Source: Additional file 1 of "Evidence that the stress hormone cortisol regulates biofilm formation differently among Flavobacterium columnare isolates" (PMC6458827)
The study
The authors grow a highly virulent and a low virulent carp isolate of the fish pathogen F. columnare, with or without the stress hormone cortisol, watch them in microfluidic chambers under flow, and measure the expression of gliding and secretion genes.

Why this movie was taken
It compares the two isolates side by side in two parallel microchannels (each 80 µm wide, 50 µm deep) in a polydimethylsiloxane body on glass. Upper channel: highly virulent isolate; lower channel: low virulent isolate. It appears to be the first experiment, without cortisol, though the caption does not say so. In that experiment bacteria entered at 1 µL/min for 1 h, then inflow stopped; medium flowed constantly at 10 µL/min, at 24 °C, for 24 h. Unlabelled cells, phase contrast, 40×, inverted microscope. Images were captured every 30 s; the interval between movie frames and the period covered are not stated. No clock or scale bar is seen in the frames checked.

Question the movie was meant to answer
Do the cells of each isolate form biofilm under flow, and if so where, when, and does it differ between the isolates?

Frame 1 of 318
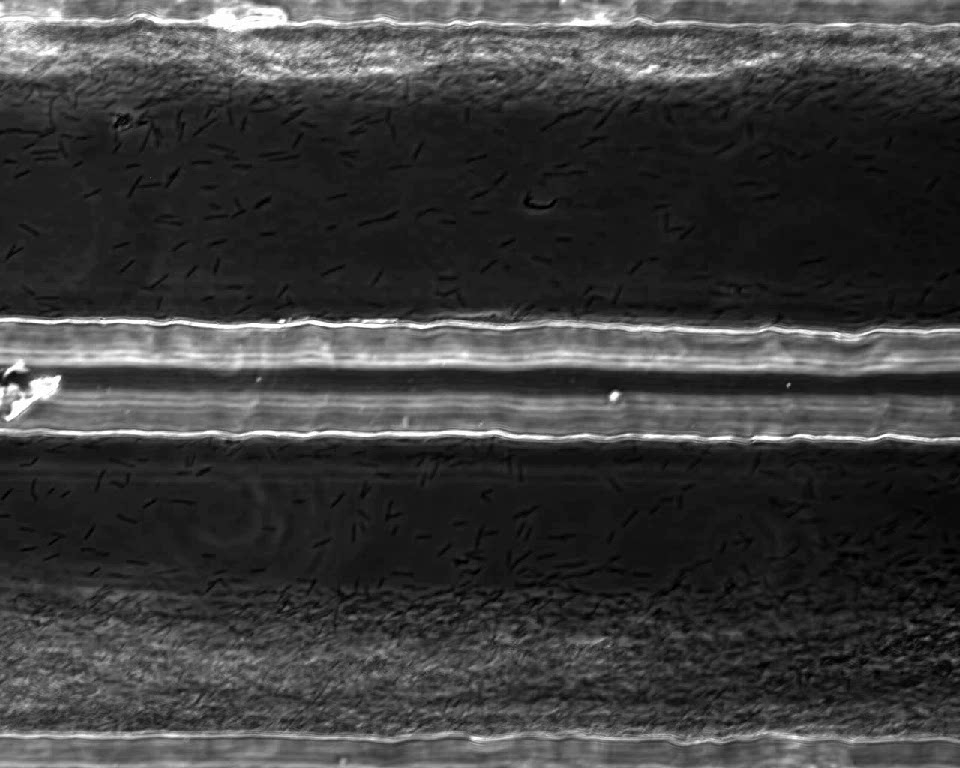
Flavobacterium columnare is a slender rod without flagella that colonises the gills and skin of freshwater fish. In its relative F. johnsoniae, the type IX secretion system exports adhesins such as SprB, and a motor driven by the proton motive force carries them along the cell surface, so the rod grips a substrate and glides. A biofilm grows when attached cells divide, recruit neighbours and hold together in secreted matrix faster than flow strips them away. Here each isolate faces that contest in its own channel, with medium supplying nutrients and exerting drag.

Colonisation is already under way in both channels. Single dark rods, roughly 4–7 µm long judged against the 80 µm channel width, lie scattered over the open floor at many angles, which suggests surface attachment rather than alignment by the current. Along each outer wall the rods merge into a dense, granular mass, probably multilayered early biofilm. The low virulent isolate's mass covers about half its channel; the highly virulent isolate's covers about a fifth, with a brighter texture. Neither has a comparable mass at the inner wall. This asymmetry may reflect uneven seeding or flow, so the low virulent isolate's larger start need not mean better biofilm formation. One frame cannot show gliding or growth.

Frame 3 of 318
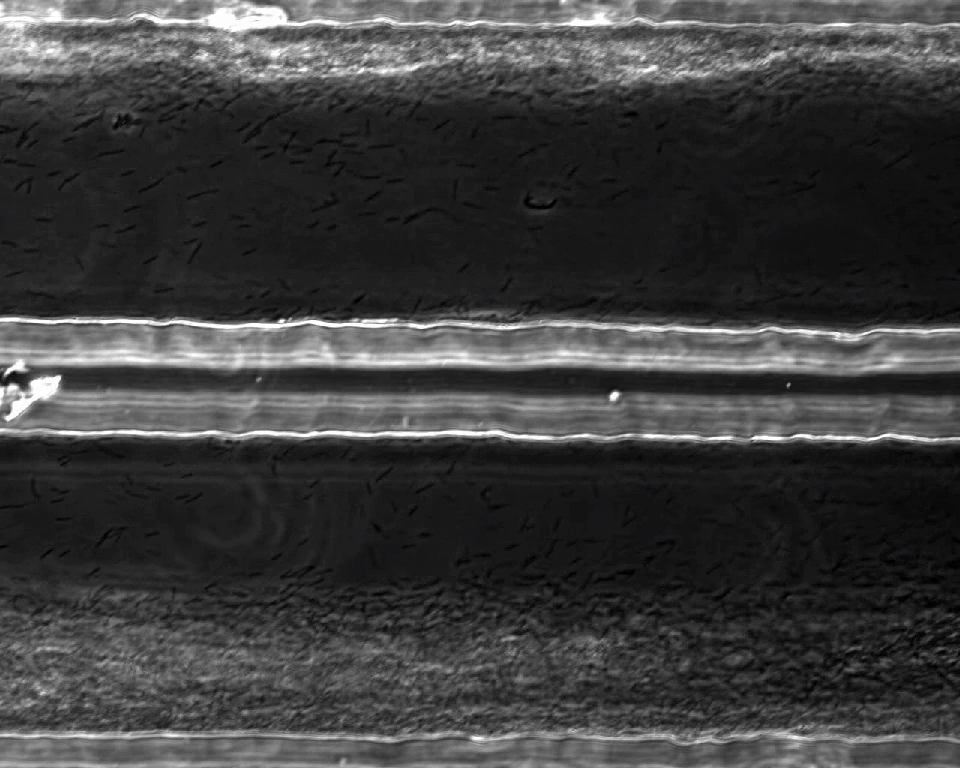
The lone rods of both isolates turn over quickly while the wall masses hold. Hardly any rod on the open floor keeps its position and angle from one frame to the next, whereas the small fixed clumps in the highly virulent isolate's channel stay put, so the cells themselves have moved. *F. johnsoniae* glides at about 1.7 µm per second on glass (PMC8986121), and *F. columnare* was slower in a direct comparison (PMC5879114). Even at a fraction of that speed, a rod could leave its place within the 30 s or more between frames. Gliding is therefore plausible, but cells detaching and others landing would look the same at this sampling. The rods stay sharp at varied angles, which still favours surface contact, though evidently a mobile or brief one.

Loss seems to outpace arrival on the open floor. Rods thin out in both channels, most clearly over one half of the highly virulent isolate's. Drag may remove them, or they may glide into the masses. Each mass keeps about the same width while its surface texture shifts, suggesting local rearrangement without measurable growth in either isolate.

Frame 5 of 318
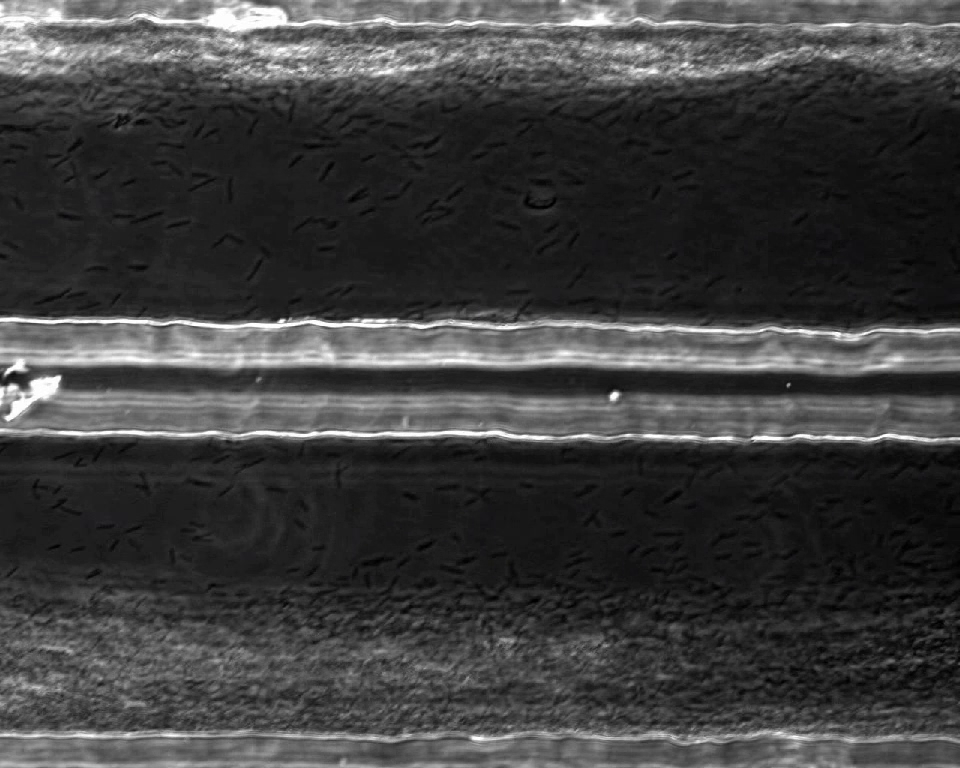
The open floor now looks like a surface in exchange, with rods arriving about as fast as they leave. In both channels the lone rods have again almost all changed place and angle, but the thinning has not continued. The low virulent isolate's floor carries at least as many rods as before, and the highly virulent isolate's remains sparse mainly over the same half. That weakens my earlier suggestion that loss outpaces arrival; it was probably a short-term fluctuation.

Several rods now touch in V-shaped or crossed pairs, more clearly in the low virulent isolate. These could be chance meetings of gliding cells or daughters still hinged after division. No pair can be followed across frames, so neither is shown, and none has seeded a lasting microcolony.

Both wall masses keep their widths and inner edges. Most lone cells therefore seem to hold the floor too briefly to build biofilm there, while packed neighbours, and probably matrix, retain cells along the outer walls.

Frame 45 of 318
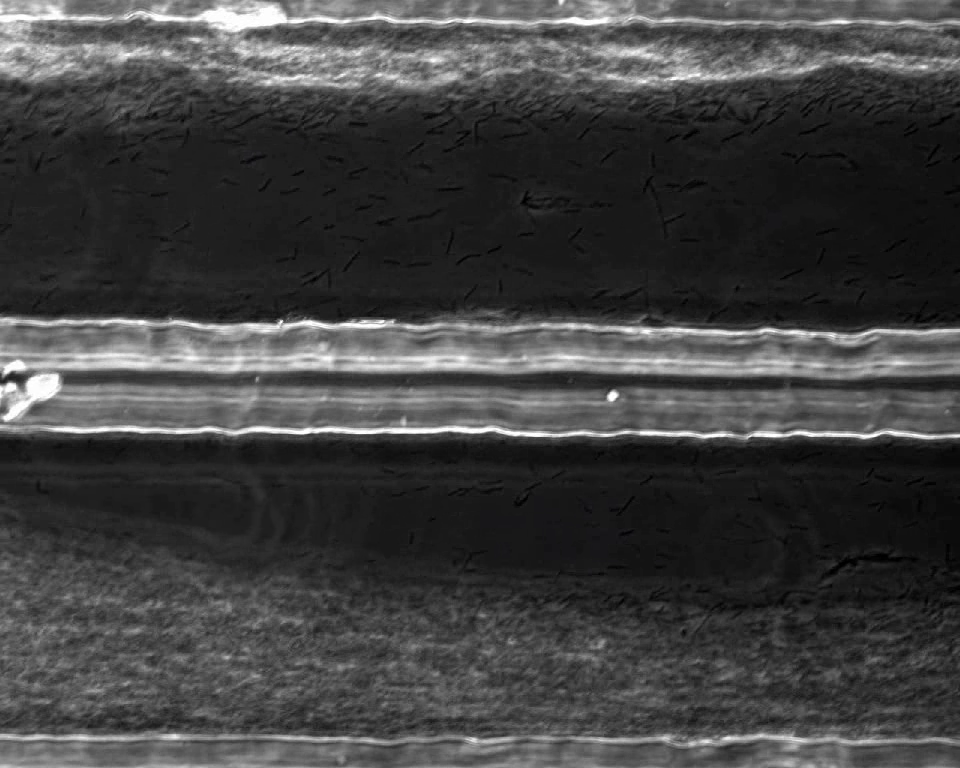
The low virulent isolate's biofilm is now gaining ground locally. At one end of the view its mass advances gradually as a wedge, from about half to more than two thirds of the channel width, while its edge farther along hardly moves. Division within the mass plus capture of arriving cells could drive this, but flow could also push soft biofilm along the wall. The wedge has a blurred fringe, probably cells overhanging the focal plane, and lone rods become scarce on the floor beside it. They may have joined the mass or been lost to faster flow through the narrowed gap.

My earlier view that floor cells stay too briefly to build anything needs amending. Beside this mass a dark, branched strand appeared early and persists, probably cells tethered together. The highly virulent isolate's fixed mid-floor clump has also gained a tail along the channel axis, consistent with cells collecting in its lee. That isolate's wall mass widens little, though rods crowd its edge and still turn over on its floor.

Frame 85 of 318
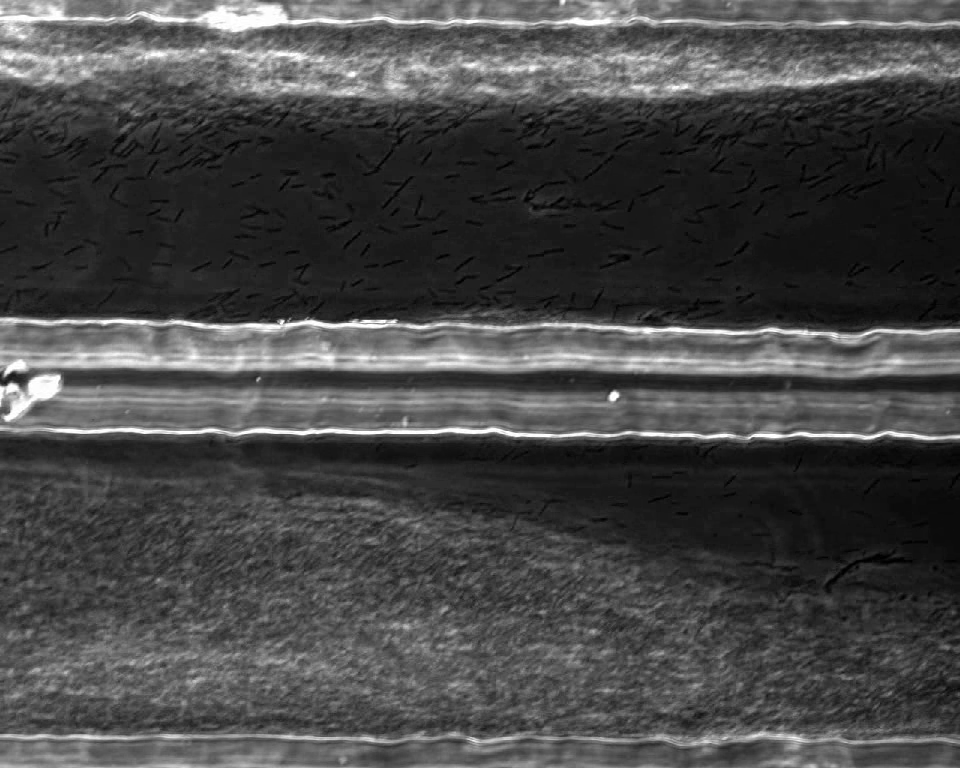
The low virulent isolate is now closing off its channel from one end. Its wedge fills about 85% of the width there and has spread along the channel, so the middle of the view has gone from about half to about three quarters covered; the far end barely changes. Nothing thins behind the front, so biomass in view has increased, through division, recruitment or biofilm sliding in from outside the view. The blurred fringe leads and packed, resolvable rods follow, many sharing an oblique orientation, as if an overhanging layer fills in down to the glass. Sideways advance slows in the later part of the interval as the gap narrows, perhaps because constant flow through it raises shear. The tethered strand still holds as the edge reaches it.

The highly virulent isolate's wall mass thickens only slightly. Its floor rods fluctuate but end more numerous, crowding below the mass and along the inner wall. They keep changing places, so this is denser colonisation without a second stable biofilm.

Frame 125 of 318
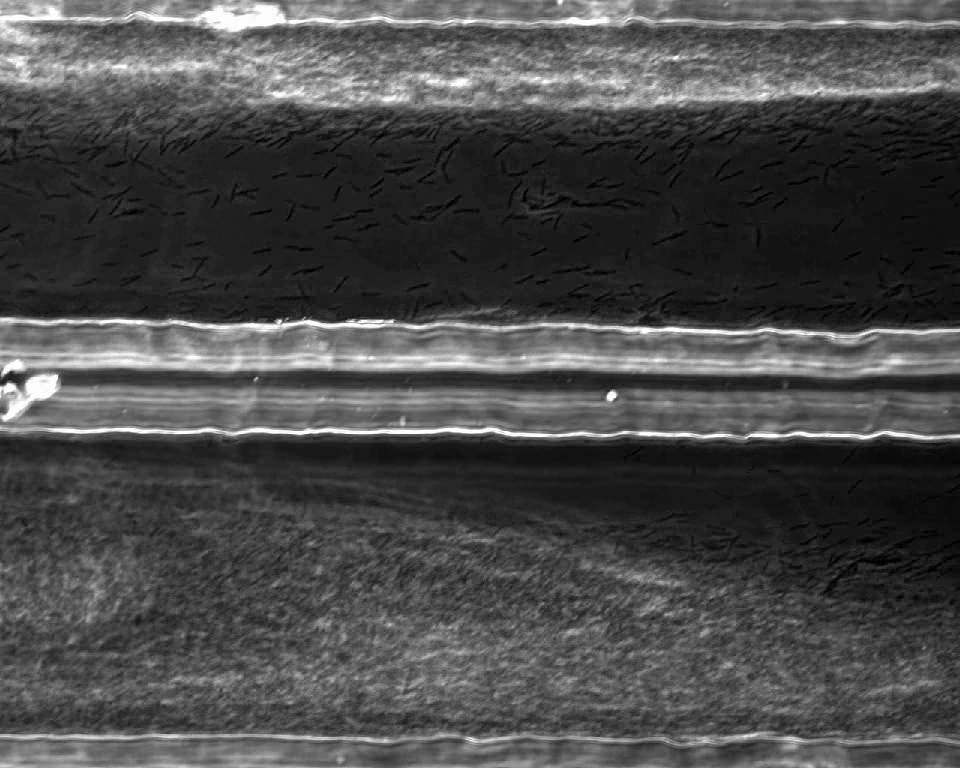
The low virulent isolate's biofilm has nearly stopped advancing, so I was premature to say it was closing off its channel. Its widest part still covers about 85% of the width, and its sloping flank holds or slips back slightly in mid-view. This fits my shear idea: as the gap narrows, erosion probably comes to balance division and recruitment, although flow was not measured. The mass is still reorganising inside. A brighter, swirled patch enters at the wide end partway through and spreads, perhaps marking thicker or less aligned packing. Beside the tethered strand, rods that were scarce now crowd the floor along the flank, probably new recruits or cells gliding out of the mass.

The highly virulent isolate's wall mass keeps thickening slowly, from roughly a fifth to a quarter of its channel, most clearly at the previously thin end. The rods bordering it form a denser band, a likely source of that growth. Its mid-floor clump fluctuates, then ends with more cells, so attachment there remains only partly stable.

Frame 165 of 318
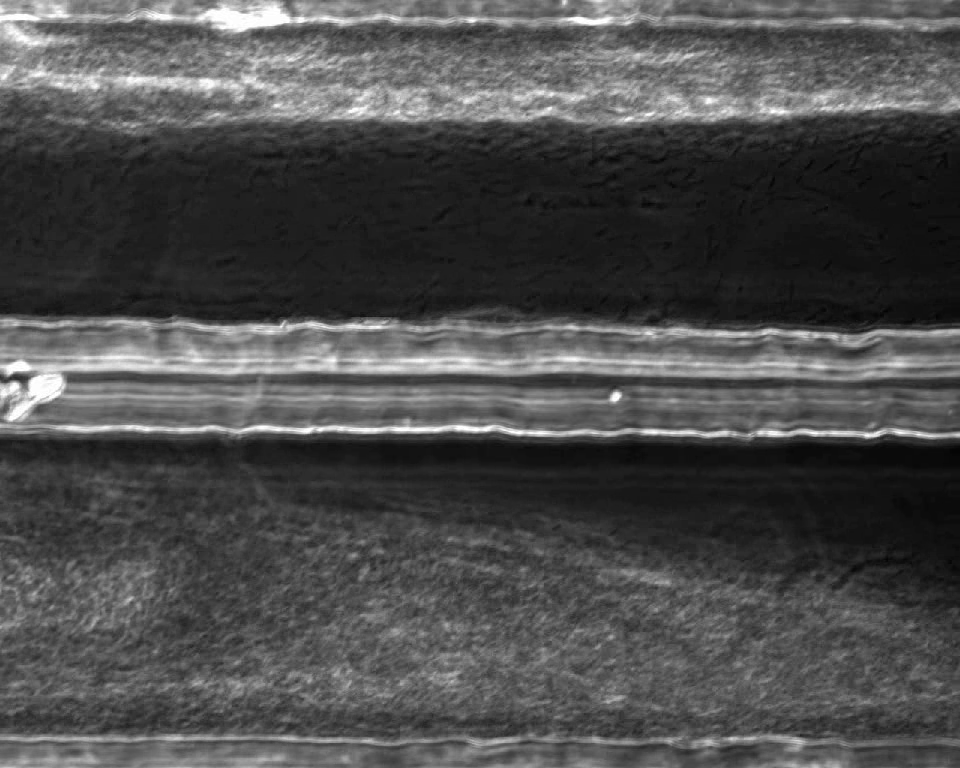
The highly virulent isolate's biofilm is now the one gaining ground. Its wall mass has grown from roughly a quarter to a third of the channel width along most of the view, including where a band of loosely packed rods bordered it before. The advance is gradual and starts while floor rods are still sharp, so a later focus shift cannot explain all of it. The border cells are probably packing into the mass while division adds more behind them. The shift does blur single rods in both channels, and the walls with them, so their fading is not evidence of mass detachment. The mid-floor clump is still faintly present.

The low virulent isolate's wedge stays near its earlier limit of about 85%, and its flank moves little. The tethered strand now sits at the edge of the mass. This supports a balance between growth and erosion in the narrowed gap, while the highly virulent isolate still has open channel to grow into.

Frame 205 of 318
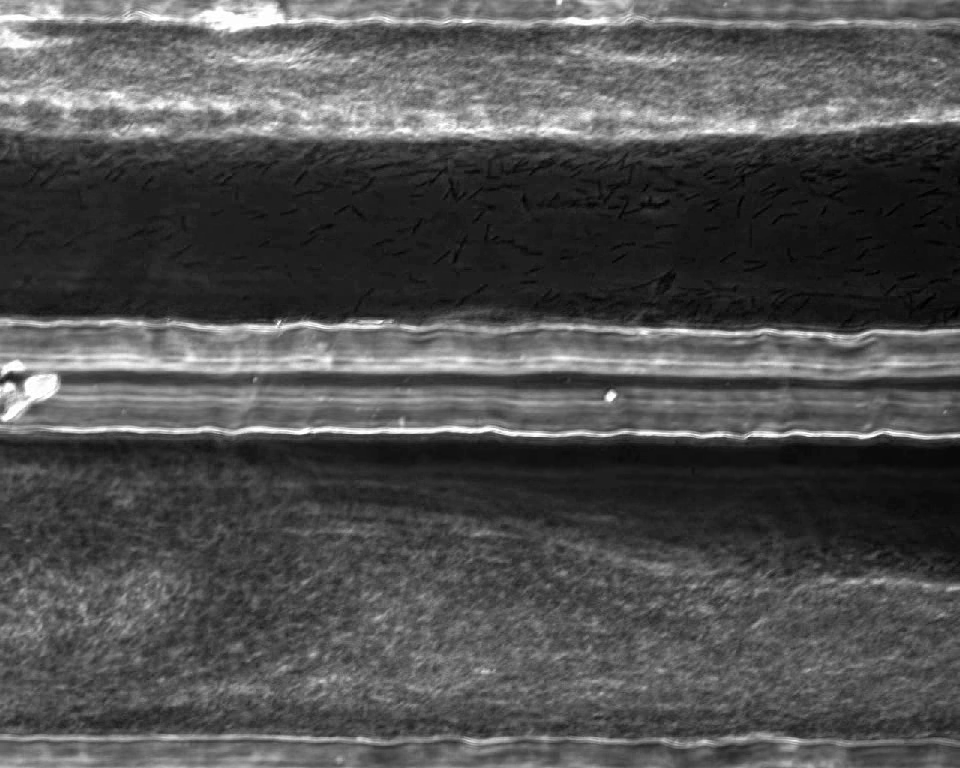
The highly virulent isolate's biofilm keeps gaining ground, thickening gradually from about a third to nearly 40% of its channel. Its edge moves outward along the whole view, and the darker border at one end takes on the granular texture of the mass, as expected if edge cells pack together and pile up while division continues behind them. Single rods return to focus early, confirming that their fading was not detachment. They seem most crowded mid-interval, especially below the mass and lengthwise along the inner wall, then thin again, partly as focus softens. The mid-floor clump now anchors a lengthwise row of cells about 40 µm long, which holds its place throughout while neighbouring rods come and go. It is a lasting foothold, but it does not widen into a second biofilm. A compact cluster near the inner wall appears only at the end.

The low virulent isolate's wide end and sloping flank move little, but its thinner far end advances modestly, to about half the channel. The tethered strand is no longer distinct there, probably absorbed or overgrown. Growth thus continues where the gap is wider, fitting the erosion-limit idea.

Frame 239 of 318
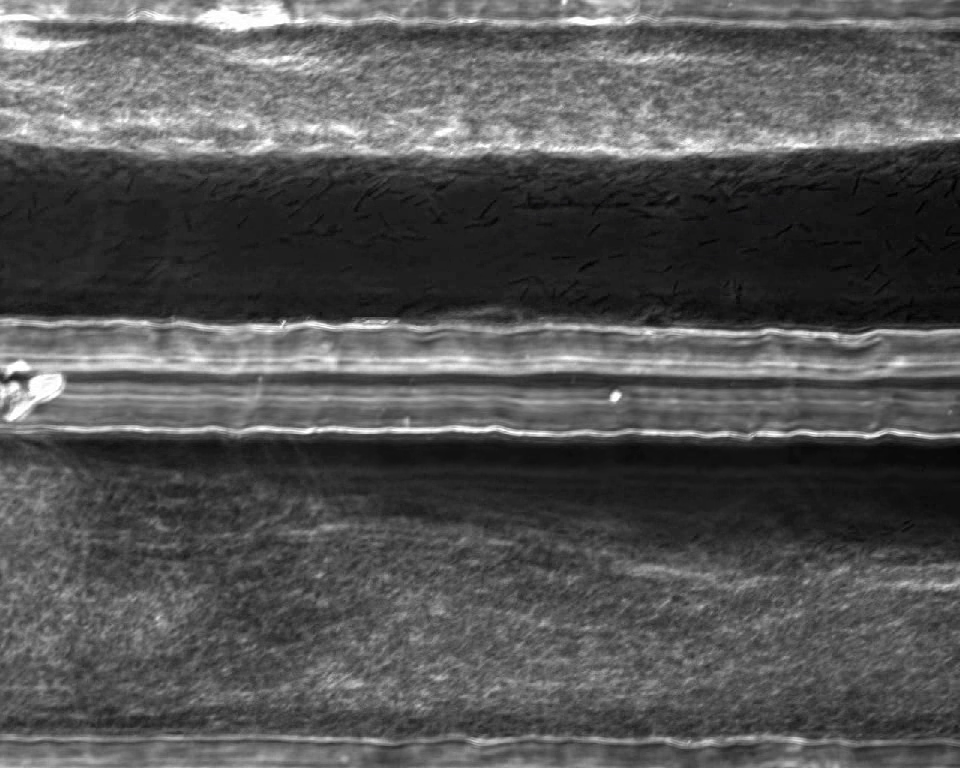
The highly virulent isolate's biofilm is still thickening without slowing, from nearly 40% to about 44% of its channel. The edge advances in small steps along the whole view. Behind it, the darker band that separated the bright rim from older biofilm takes on the same granular texture, so newly added cells are probably packing and layering while others join in front.

On the floor, that isolate's lengthwise row of rods stays in place throughout, and the advancing edge is closing on it. The compact cluster near the inner wall vanishes almost at once, so it was transient. Other rods fade, then sharpen again late, probably through focus rather than detachment and return.

The low virulent isolate adds granular biofilm beyond its old edge at the thinner far end, in keeping with growth where the channel is more open. Late on, brighter, coarser biofilm with a curved front slides into view at the wide end. The mid-view flank then slips back by about 5% of the channel width, beginning with one abrupt shift between adjacent frames that also moves texture deep in the mass. The biofilm therefore yields in bulk, probably pushed and pressed by flow or by the incoming material; division or cell-by-cell erosion would act more gradually.

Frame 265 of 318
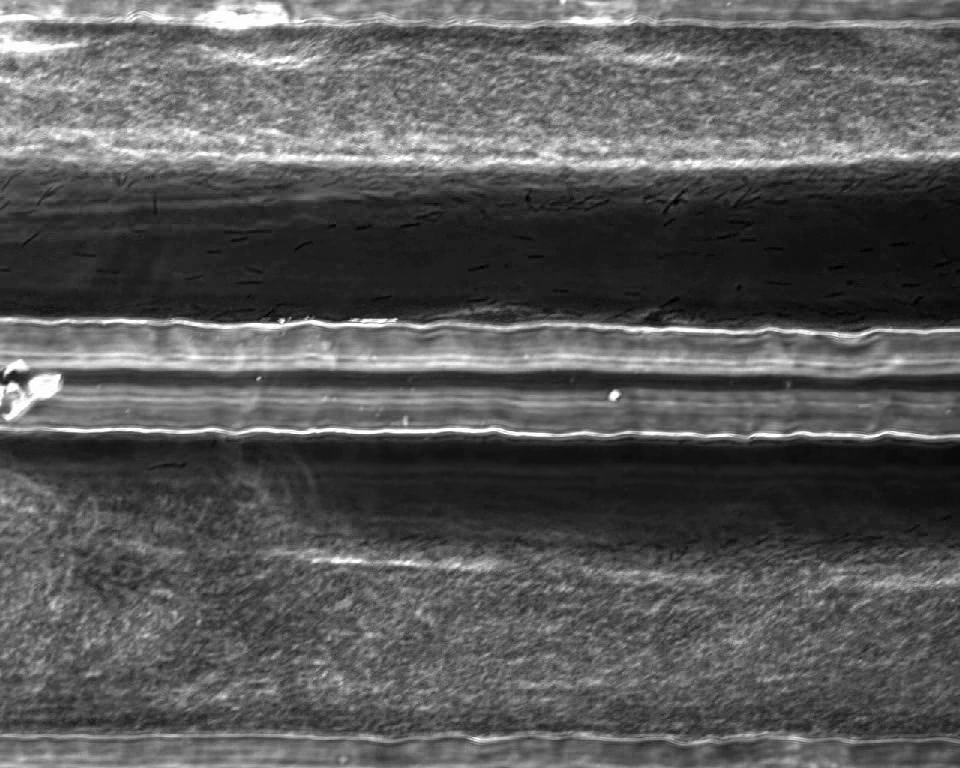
The highly virulent isolate's channel is abruptly swept nearly clear of lone rods while its wall biofilm holds. Rods crowd the floor early; then, midway between two adjacent frames, their number falls by more than half with focus unchanged. About 85% of the survivors lie along the channel axis, against about 65% before. A brief surge of flow or a passing loose mass probably stripped weakly held cells. The anchored lengthwise row survives, so its attachment is firmer. Rods return only slowly and stay mostly aligned, as stronger shear in a narrowing gap might produce. The wall mass loses nothing and gains about 4% of the width, reaching roughly 48%, at least as fast as before. At the end, blurred lengthwise strands appear suddenly beside it at one end; they may be streamers of cells and matrix above the focal plane, but whether they last is not yet known.

The low virulent isolate keeps its few edge rods through the sweep, so the disturbance was confined to one channel. Late in the interval its mid-view flank drops back by about 5% of the width, mostly within a few frames, leaving a steeper shoulder at the wide end and a sharper, brighter edge beside the gap. Flow has probably compressed or stripped a soft overhanging layer, so a balance of slow growth and erosion no longer explains it. The thinner far end barely changes.

